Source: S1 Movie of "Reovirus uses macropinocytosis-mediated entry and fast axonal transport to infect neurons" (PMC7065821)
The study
The authors add reovirus to primary rat neurons in culture and examine how the virus gets into these cells and what happens to it afterwards, using live imaging, small-molecule inhibitors and microfluidic devices.

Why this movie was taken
It is part of the basic description of virus behaviour in cortical neurons, cultured from rat embryos on glass-bottom dishes. No inhibitor is mentioned for this movie. Neurons were incubated for 30 min with fluorescently labelled virions of reovirus strain T3SA+, the inoculum was washed off, and the cells were filmed live at 37°C. Single panel: bright field (grey) shows the cells; green is the dye on the virions. Magenta circles mark puncta detected by tracking software; yellow lines are the tracks of any puncta that travel more than 6.5 µm during the recording. Circles and lines are overlays, not stains. Single confocal optical section, field about 82 x 82 µm, one frame about every 0.26 s, printed clock 0.0 to 59.5 s. Scale bar 10 µm.

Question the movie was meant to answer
What do individual virus puncta do over one minute in a field of cortical neurons, and do any of them change position?

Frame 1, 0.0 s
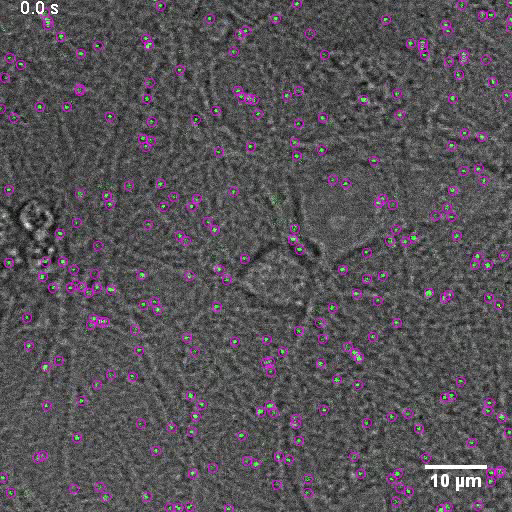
These are rat cortical neurons, whose cell bodies extend a mesh of axons and dendrites packed with microtubules, carrying reovirus on or in them. Reovirus is a non-enveloped particle about 85 nm across. In other work its σ1 attachment protein binds sialic acid, as T3SA+ can, and the receptor JAM-A, while the outer-capsid protein σ3 engages NgR1 and PirB, both found on neurons (PMC10163058). Also from other work, mostly in other cell types, bound virions are endocytosed and acid-dependent cathepsins strip the outer capsid so that the core can reach the cytosol (PMC4349883). Endosomes can ride dynein or kinesin along microtubules, so a virion inside one could travel far from where it entered. The film asks which particles make such journeys within a minute.

After the 30 min inoculation and wash, virus is already widely attached: over two hundred puncta mark the field, most of them over the fine neurite mat and the rest around the central cell bodies, whose interiors hold few in this optical section. Some sit in tight groups or short rows, probably along neurites. Each spot is diffraction-limited, so it could be one virion or several, at the surface or in an endosome; dye alone cannot tell. No track is drawn yet, so motion is still unknown.

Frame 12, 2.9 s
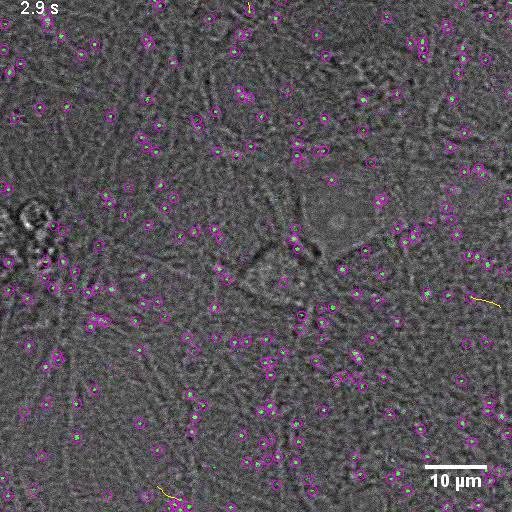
A few reovirus particles now make directed runs while most stay anchored, which is what cargo moving along neurite microtubules would look like. On the side beyond the large cell body, one punctum follows a smooth, gently curved path of about 5 µm toward the cell bodies. It covers about 4 µm by 1.6 s, then slows. A second, near the lower edge, starts at about 1.8 s and covers some 4 µm in just over a second, running past these cell bodies at a distance of over 30 µm rather than toward or away from them; a third has just entered at the upper edge.

Speeds of 2 to 4 µm/s fit fast motor transport, probably of virion-carrying endosomes, although no membrane or microtubule is labelled. A free virion could diffuse this far, but would zigzag. Direction alone cannot identify dynein or kinesin, because each neurite's parent cell is unknown.

Most other bright puncta hold their positions, so they are probably surface-bound or in stationary endosomes. Fainter ones come and go, perhaps through focus or near the detection limit.

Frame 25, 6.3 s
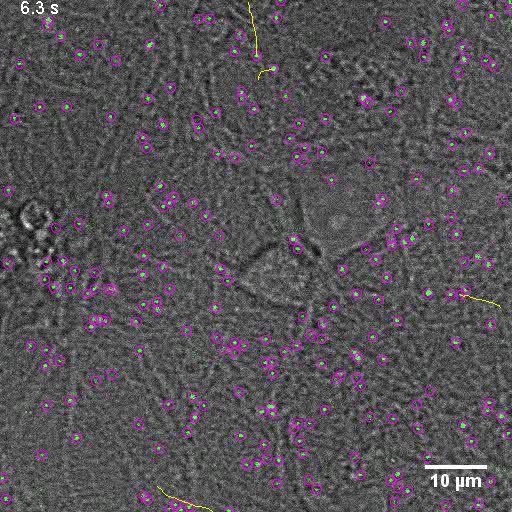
Virus-carrying cargo in these neurites moves in a stop-and-go manner. The particle that entered at the upper edge barely advances until about 3.9 s, runs some 6 µm toward the central cell bodies along a nearly straight path at about 3.5 µm/s, then almost halts by 5.7 s. Such bursts and pauses suit an endosome whose motors engage and disengage, or meet obstacles, although neither is visible here.

A new runner, first tracked at about 4.7 s just ahead of it, initially heads the opposite way, then bends sharply sideways. It may have changed microtubules, or followed a branch or crossing neurite. Opposite headings in such a small area fit bidirectional traffic, but not necessarily in one process.

The lower particle's track reaches the field edge by about 5.2 s, after nearly 10 µm. The first runner only creeps another 1.5 µm. Most bright puncta, including the pair where the two cell bodies meet, remain anchored.

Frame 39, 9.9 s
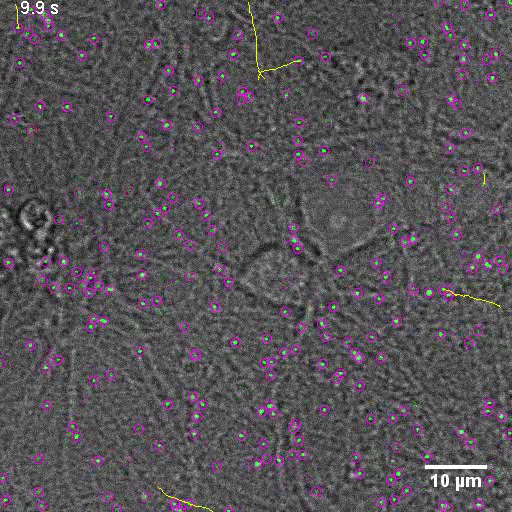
Neighbouring virus particles use shared routes through the neurite mesh. The particle from the upper edge restarts after its pause and moves another 3 µm or so toward the cell bodies, reaching the bend of the sideways runner's track at about 8 s. The earlier particle, meanwhile, has gone another 4 µm or so along its new heading at nearly 2 µm/s, then all but stops after about 8.6 s. Two tracks meeting at one place strengthen the idea of a branch or crossing of neurites, where motor-driven endosomes could change microtubules, although one optical section cannot prove that the processes connect.

The first runner advances roughly 3 µm more in small steps, still toward the cell bodies. Two further particles are now tracked: one near the right-hand margin covers only about 2 µm, while another, by the clock, covers 3 to 4 µm from about 8.6 s. Most bright puncta stay put, so transport remains limited to a small minority, each starting and stopping independently.

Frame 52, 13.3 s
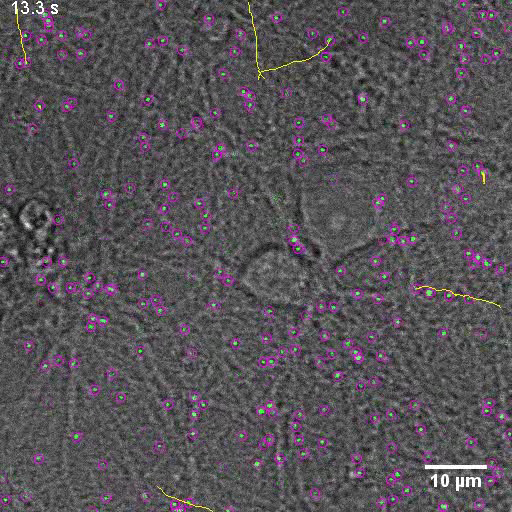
Virus cargo can restart after a pause and get past stationary particles on the same line. The first runner now advances about 4.5 µm toward the cell bodies at a fairly even 1.3 µm/s and, at about 11.5 s, passes a bright anchored punctum that stays where it was. The two may lie on different microtubules, in overlapping neurites, or one on the surface and one inside. The slow, steady pace suggests continued motor engagement, perhaps under more drag than in its early burst.

The sideways runner restarts, covers 2 to 3 µm by about 11 s, slows, then jumps forward again after 12.8 s along a curve. No punctum is now marked at the bend where the upper-edge particle ended, so it probably left focus or was lost; exchanged track identities are possible, which weakens the case for a shared route.

Near the upper corner, another particle adds about 6 µm, mostly after 11.5 s. The right-margin particle only jitters, like tethered cargo.

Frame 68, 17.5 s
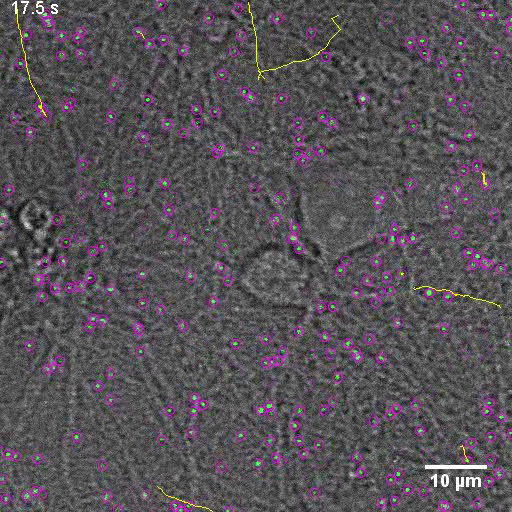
Motor-driven transport of virus continues, with one particle making the longest unbroken run so far. The particle from the upper corner covers about 9 µm along a smooth curve at roughly 2 µm/s without an obvious stop, which suggests an endosome staying engaged with microtubule motors rather than switching between bursts and pauses.

At about 16.7 s it reaches a bright punctum that had held still, and the track then continues another 1.5 µm beyond. It may have slipped past, or the waiting punctum may have set off instead; when two spots merge, the dye cannot say which virion left.

The sideways runner advances quickly until about 14.6 s, then doubles back sharply by 15.4 s. No punctum remains marked at its end, so that last turn could be a real track switch or a tracking mismatch. The first runner's track has also stopped growing.

Near the lower right corner, a new particle moves about 2.5 µm away from the cell bodies from roughly 16 s, while most puncta stay anchored.

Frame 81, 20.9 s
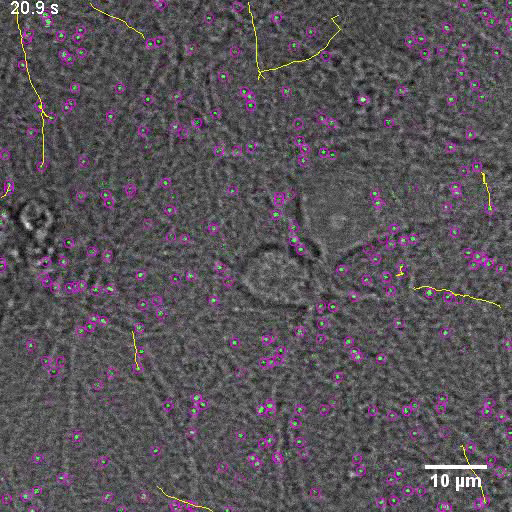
Motor-type transport of virus picks up in several neurites at once, with cargo heading in different directions. Where the corner particle met a stationary punctum, two tracks now diverge. One runs nearly straight for about 8 µm, fastest (3 to 4 µm/s) just before 19.3 s and then slowing to about 2 µm/s; the other creeps aside by a micrometre or so. So two virus-bearing objects probably left the meeting point, though which one arrived there remains unclear.

Some 20 µm from there, another particle covers about 10 µm away from the central cell bodies and reaches the upper field edge by about 20.4 s. At roughly 3 µm/s on a smooth path, it again fits endosomal cargo on microtubules better than free diffusion. A new runner covers about 6 µm from roughly 19 s, and the lower-corner particle adds about 7 µm.

The right-margin particle, earlier likened to tethered cargo, now moves off about 4 µm, so its jitter was a pause. By contrast, a punctum beside the large cell body only zigzags over short distances, as if confined.

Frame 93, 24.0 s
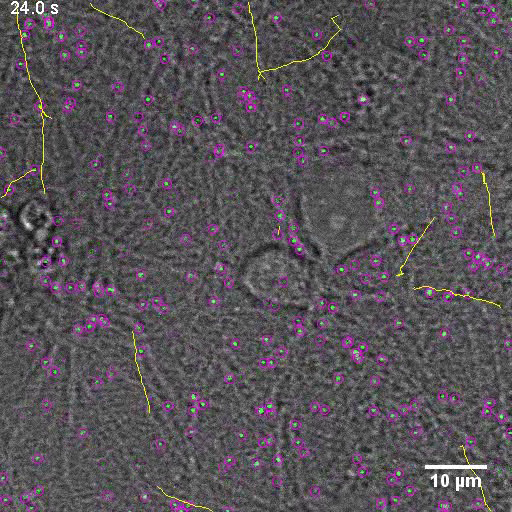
Virus cargo that looked confined can switch abruptly into long-range transport. The punctum beside the large cell body, which I described as only zigzagging, now travels about 9 µm along a nearly straight path past the cell's flank at close to 3 µm/s, so its confinement was a pause. Probably an endosome's motors engaged productively on a microtubule after a stalled or back-and-forth phase. Diffusion would be unlikely to give such a sustained heading.

Elsewhere, the runner first seen at about 19 s goes another 7 µm away from the cell bodies, halting by 23.5 s. The corner particle's fast run slows to an end by about 23 s after 4 to 5 µm, and the right-margin particle likewise adds 4 to 5 µm. None of these three is marked at its track's end now, so loss of focus is as likely as arrest. A new particle enters from the left-hand edge, advancing in steps of uneven speed, while most puncta remain anchored.

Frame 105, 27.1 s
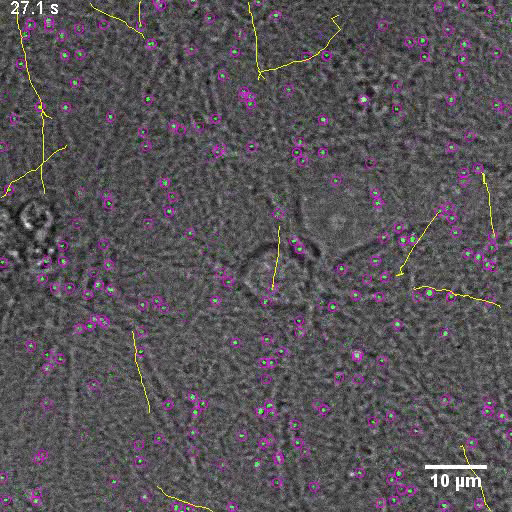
Virus cargo now reaches a cell body: a new runner travels about 9 µm from beside the larger soma across the outline of the smaller one. It starts near 4 µm/s, drops to about 2.5 µm/s over the soma and nearly halts by 27.1 s. If it is inside, this fits an endosome carried into the soma and slowing among less aligned microtubules or crowded organelles. It could equally be in a neurite crossing above or below, and a path tilting out of the section would also look slower.

The left-edge particle crosses the corner particle's older route without turning, moves about 6 µm, mostly before 25.6 s, and is then no longer marked. Crossing routes therefore need not be connected, as overlapping neurites would allow. The flank runner stops by about 24.5 s beside a stationary group. Another particle enters from the upper edge at about 26 s and covers nearly 4 µm; most bright puncta remain anchored.

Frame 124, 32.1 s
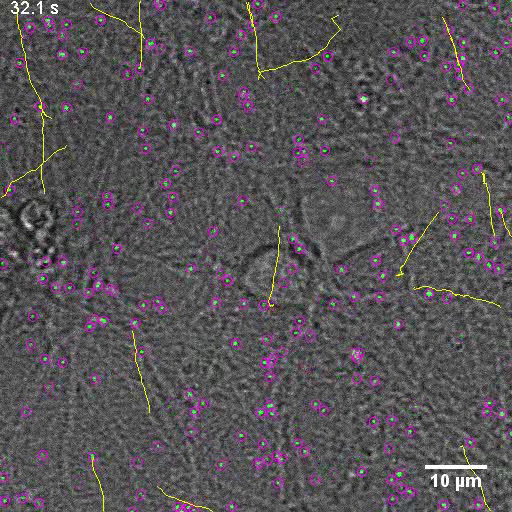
Virus cargo keeps setting off from separate sites. One new particle, near the upper right corner and well clear of the cell bodies, covers about 12 µm from roughly 28 s, at a steady 2.5 to 3 µm/s past stationary virions; another enters at the lower edge and travels about 9 µm in some 2 s. Such sustained runs fit endosomes pulled by engaged motors. At the right-hand edge, a third moves inward at about 2 µm/s, roughly opposite to the earlier right-margin run nearby, so traffic there goes both ways, perhaps in neighbouring neurites.

The recent upper-edge arrival runs until about 28.7 s, pauses for over 2 s, then jumps nearly 3 µm. Another particle seems to be starting along the first upper-edge particle's old line, which revives the case for a shared route.

The soma runner's slowdown was brief: it reaches the smaller soma's far margin by about 28.7 s and stops. Its straight path suggests cytoplasm or a neurite above or below the nucleus. Most puncta stay anchored.

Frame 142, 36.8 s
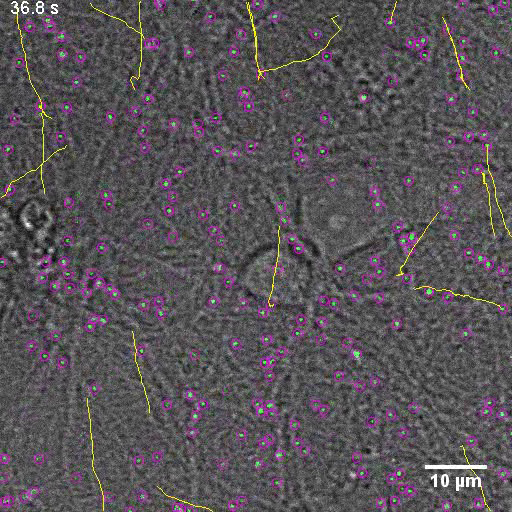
Two virus particles now retrace, or run alongside, paths used by earlier cargo. The second upper-edge particle has followed the first one's old line to its bend, where a punctum is marked again. This strengthens the shared-route idea, since separate endosomes on one microtubule bundle would repeat the same path. Near the right-hand edge, the inward runner adds about 11 µm at roughly 2.3 µm/s, nearly parallel to the earlier opposite run and within a few micrometres of it. That fits two-way traffic in one neurite or in neighbours, but the dye cannot separate these or identify the motor.

The lower-edge particle adds nearly 10 µm at about 4 µm/s and stops by 34.5 s close to a stationary punctum. It is soon no longer marked, so it may have left focus. The later upper-edge arrival hooks sideways and then onward, possibly a track switch, but a punctum lay there already, so mismatched identities are possible. Another particle enters at the upper edge around 36 s; most puncta stay anchored.

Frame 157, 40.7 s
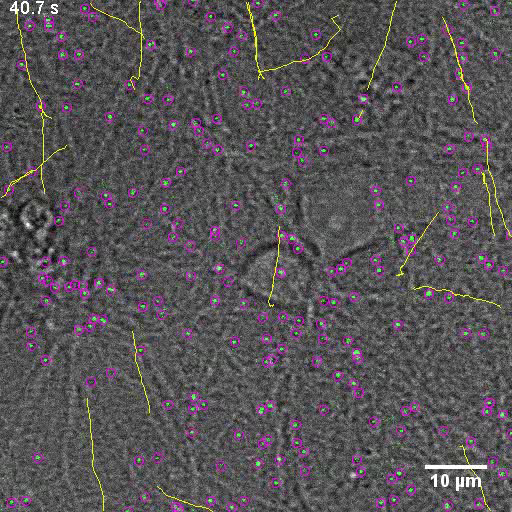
Virus-carrying cargo can keep up a very fast run for several seconds without pausing. The newest particle from the upper edge covers about 16 µm toward the larger soma at a fairly even 4 µm/s. At about 40 s it passes a bright anchored virion, which remains in place, so that spot is no barrier. Such a sustained speed suggests an endosome with motors continuously engaged on a microtubule, though an exchange of the two puncta cannot be excluded.

Reuse of routes gains support, now in the opposite direction. Near the right-hand edge, the inward runner comes up to a waiting punctum by about 37.3 s, and one punctum then carries on with the same heading for about 8 µm at some 2.3 µm/s, reaching the far end of the 28 s run by 40.7 s. Either the runner slipped past or the waiting virion set off instead. Its heading is opposite to that earlier run, so one neurite, or two bundled ones, may carry cargo both ways. From the left-hand edge, a second track retraces the first few micrometres of the earlier particle's path.

No punctum is now marked at the bend where the second upper-edge particle arrived. Most bright puncta, including one over the smaller soma, stay anchored.

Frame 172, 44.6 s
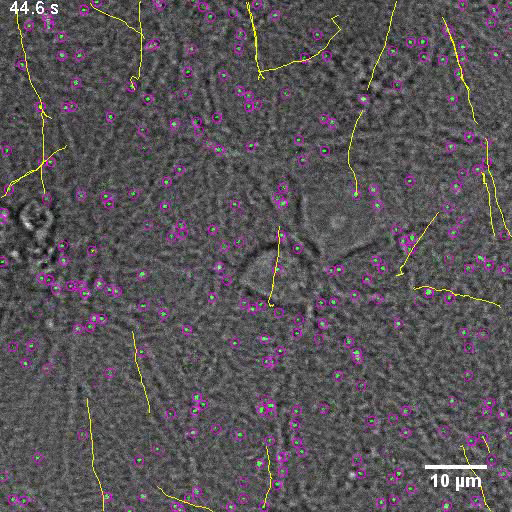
Virus cargo now reaches the larger cell body at the end of a journey of about 30 µm since it entered at the upper edge. The particle covers another 12 µm at roughly 3 µm/s without an obvious stop, bending gently before crossing the soma's outline at about 43 s and going several micrometres beyond. Such persistence fits an endosome whose motors stay engaged while its microtubule track curves, and would deliver virus to the soma within seconds. It may instead lie in a neurite crossing above or below, since it slows only slightly over the soma.

Near the right-hand edge, the punctum that took up the inward heading passes an anchored one and runs some 10 µm back along the 28 s run's own line, at about 2.5 µm/s. Opposite runs overlying each other this closely make a shared neurite more likely, although two bundled processes would look the same.

Below the smaller soma, a new particle travels nearly 10 µm away from it from about 41 s, also at about 3 µm/s, alongside a row of stationary puncta that probably marks a neurite. A short track of 2 to 3 µm appears late near the lower right corner. Most bright puncta stay anchored.

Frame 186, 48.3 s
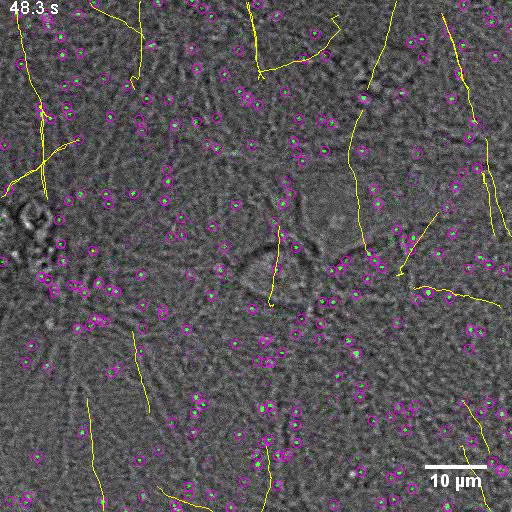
Virus cargo does not have to stay at a cell body it reaches: the long-distance runner adds nearly 10 µm at an average of about 2.5 µm/s, crossing the larger soma to its far margin, where stationary virions lie. That makes about 40 µm from the upper edge. I suggested this run would deliver virus to the soma, but a neurite passing above or below is now at least as likely; microtubules skirting the nucleus also fit.

A second route shows two-way traffic. Along the corner particle's old path, a punctum at its far end travels back about 13 µm at nearly 4 µm/s to the earlier meeting point, within about 1 µm of the old line. Oppositely directed motors could share one neurite here, although adjacent processes remain possible. The punctum retracing the 28 s run near the right-hand edge reaches that line's upper end by about 45.5 s.

The second left-edge particle follows the earlier path and goes about 2 µm farther, mostly by 47 s. The lower-corner particle adds about 6 µm toward the cell bodies, opposite to its earlier neighbour. Most puncta remain anchored.

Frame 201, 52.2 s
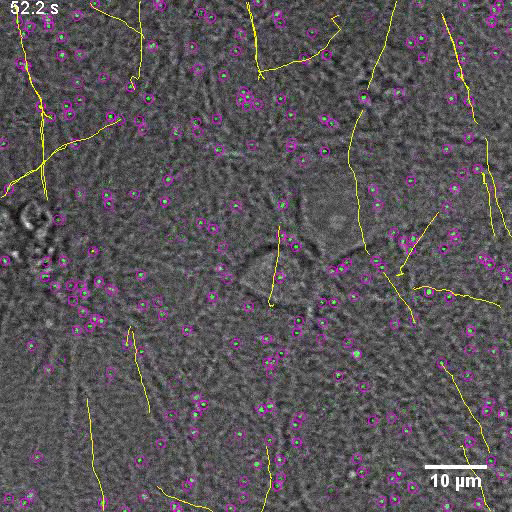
Virus cargo now leaves the larger soma's far margin, making passage past the cell more likely than delivery to it. From about 49.5 s, a particle sets off among the stationary virions there and covers about 9 µm at roughly 3.5 µm/s, continuing the long-distance runner's heading. If it is the same endosome, its journey exceeds 50 µm. However, a gap of some 4 µm separates the tracks, so one of the waiting virions may have been picked up instead.

On the corner route, the returning particle slips past the stationary punctum at the old meeting point by about 49 s and covers another 6 µm or so toward the corner, then halts at about 51.5 s beside another anchored virion. So it retraces the corner particle's whole route in reverse, again with bursts and pauses.

The second left-edge particle adds over 7 µm in bursts and pauses, going well beyond where the first disappeared and passing an anchored punctum that stays put. The lower-corner particle adds about 7 µm toward the cell bodies. In the mat beyond the clumped cell, a new 3 µm track begins beside the start of the 19 s run and heads the same way, probably a second cargo in the same neurite or a neighbour. Most puncta remain anchored.

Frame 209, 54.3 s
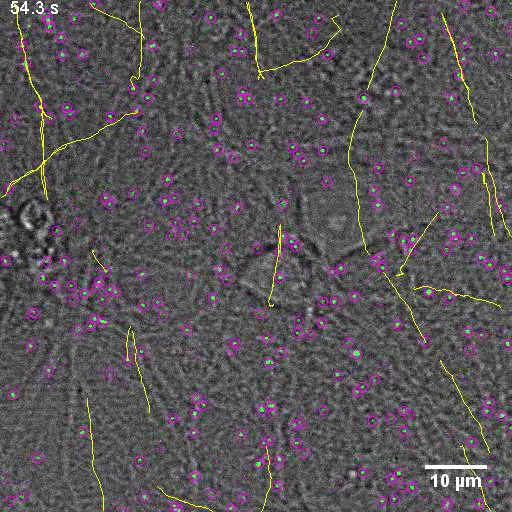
Virus transport continues mainly as short bursts and slower advances that end in halts. The particle that left the larger soma's far margin adds about 3.5 µm on the same heading but nearly stops by about 53.8 s, and the second left-edge particle creeps nearly 3 µm farther before halting around 54 s. An endosome whose motors detach, or that meets an obstacle, would behave this way, though neither is visible here.

Two particles now approach each other head-on along the corner route. A punctum that had sat still near the corner sets off at about 52.8 s and covers some 4 µm down the line, while the returning particle, paused since 51.5 s, begins to move again at about 54 s. This is what opposed motors working in one neurite would look like, although bundled processes remain possible.

Beside the clumped cell body near the left-hand edge, a previously still punctum sets off at about 53 s, covers nearly 4 µm in about a second and stops close to a group of anchored virions. A further particle retraces the first 3 to 4 µm of the earlier run toward and over the smaller soma's margin, so that path probably follows a lasting microtubule bundle, inside the soma or in a neurite crossing it. The track parallel to the 19 s run gains another 2.5 µm. Most puncta stay anchored.

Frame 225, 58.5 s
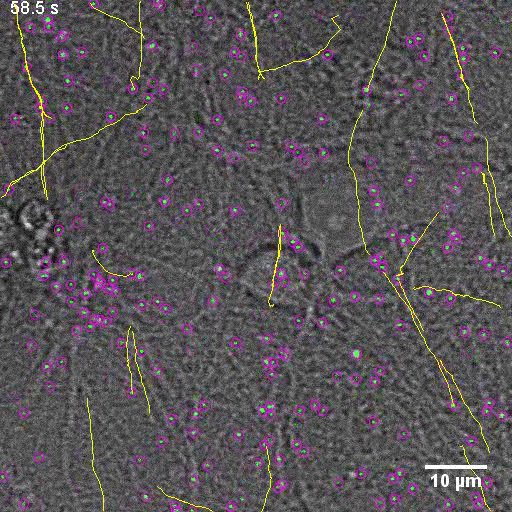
The halts described last time were mostly pauses: virus cargo in several neurites sets off again. On the corner route the two approaching particles meet at about 54.9 s, merge briefly into one spot, and part in opposite directions. One reaches the upper edge by about 57 s at roughly 3 µm/s; the other runs some 8 µm back toward the old meeting point at about 2.5 µm/s. Either they passed each other or both turned back, which the dye cannot tell. Passing would require separate microtubules, within one neurite or in two bundled ones.

The particle that left the larger soma's far margin restarts after about 54.5 s and covers some 11 µm on the same heading, beside the lower-corner particle's inward path. A track of nearly 10 µm toward the soma appears alongside from about 55.7 s, starting about 6 µm ahead of where the lower-corner particle was last marked, so it may be that cargo continuing. Here too, opposite runs lie within a micrometre or so.

The second runner over the smaller soma follows the first across most of the cell, but more slowly. The track parallel to the 19 s run waits until about 57.2 s, then covers about 5 µm at roughly 4 µm/s. Beside the clumped cell, the particle creeps up to an anchored punctum. Most puncta remain anchored.

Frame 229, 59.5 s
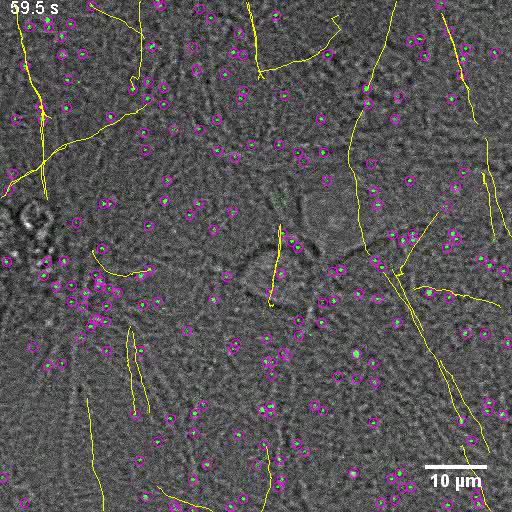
Virus transport continues to the end of the minute. On the corner route, the particle heading away from the corner reaches the old meeting point and is about 2 µm past it, so it too passes the stationary punctum there. The track parallel to the 19 s run keeps a steady 3.5 µm/s or so for another 3 to 4 µm in the same direction as that older cargo, but its path now lies about 2 µm away, so a neighbouring neurite is more likely than the same microtubule bundle. Beyond the larger soma, the particle that restarted adds nearly 3 µm on its heading, and its opposite-going neighbour ends 1 to 2 µm nearer the soma before its punctum is lost.

Beside the clumped cell, the creeping particle jumps past the anchored punctum by about 59 s and reaches some 2 µm beyond it, so that virion was no barrier.

Over this minute, most bright reovirus puncta stay anchored, while a minority make stop-and-go runs, mostly at 2 to 4 µm/s, both toward and away from cell bodies. Motor-driven endosomes best explain this, but without labelled membranes, microtubules or motor inhibition that remains an inference; uncoating cannot be judged.

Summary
In these neurons, reovirus most plausibly binds the surface, enters endosomes, and is then carried by motors along neurite microtubules. Over 200 puncta are already attached at 0 s, and most bright ones stay in place. A minority run in bursts from the first seconds: the upper-edge particle bursts, halts and restarts by 9.9 s, and the first runner passes an anchored virion at about 11.5 s. From 16 to 24 s several neurites are active, and a punctum confined beside the larger soma abruptly departs. From 36 s, cargo crosses the field from the upper edge at 3 to 4 µm/s and reaches the larger soma's far margin by 48.3 s. Cargo then continues outward from about 49.5 s, making some 70 µm in all if it is one particle, though the path has two gaps. Meanwhile several routes are reused in reverse: near the right-hand edge from 37 to 45 s, and on the corner route from 44 s, where two particles meet head-on at about 54.9 s and part in opposite directions.

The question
Most bright puncta stay put or jitter for the minute, but some clearly change position, travelling 7 to over 25 µm in directed, stop-and-go runs, mostly at 2 to 4 µm/s. The movie answers this clearly: comparing 0.0 s, with no tracks, with 13.3, 32.1, 48.3 and 59.5 s shows tracks accumulating among stationary puncta. The moving fraction is only partly answered. About half of the puncta marked at 0 s, and about 60% of the brightest third, still have a punctum within 0.65 µm in the last two seconds; the others mostly vanish without a drawn run, probably through focus or faintness. Movements under 6.5 µm are not drawn, and one particle can yield several tracks. What carries them is not shown: directed paths suggest endosomes on microtubules, but neither is labelled. The authors' dextran film, in which virus puncta travel with a marker of fluid uptake, supports vesicles as carriers.

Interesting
1. Opposite runs lie within 1 to 2 µm of each other on three routes: near the right-hand edge (28 to 45 s), beyond the larger soma (44 to 59.5 s) and on the corner route (9 to 59.5 s). On the last, two puncta merge head-on and separate. One neurite may carry both dynein- and kinesin-driven virus, or bundled processes may lie side by side. The opposite directions are fairly certain; a shared neurite, and whether the two particles passed or turned back, are not. EB3 comets with axon and dendrite markers, two virion colours, or aligned axons in microfluidic channels would test this.

2. Stationary puncta set off suddenly (about 21 and 53 s). Some "anchored" virus may already be inside waiting endosomes. Confidence is moderate, since puncta can swap identities. Quenching surface dye and labelling Rab5, Rab7 and LAMP1 would separate surface virus from internal virus.

3. Sustained runs near 4 µm/s (36 to 40 s) are fast for endosomes, so several motors may act together on small carriers. The speed is fairly sure, the explanation a guess. Acute dynein or kinesin inhibition and nocodazole, with faster imaging, would test it.

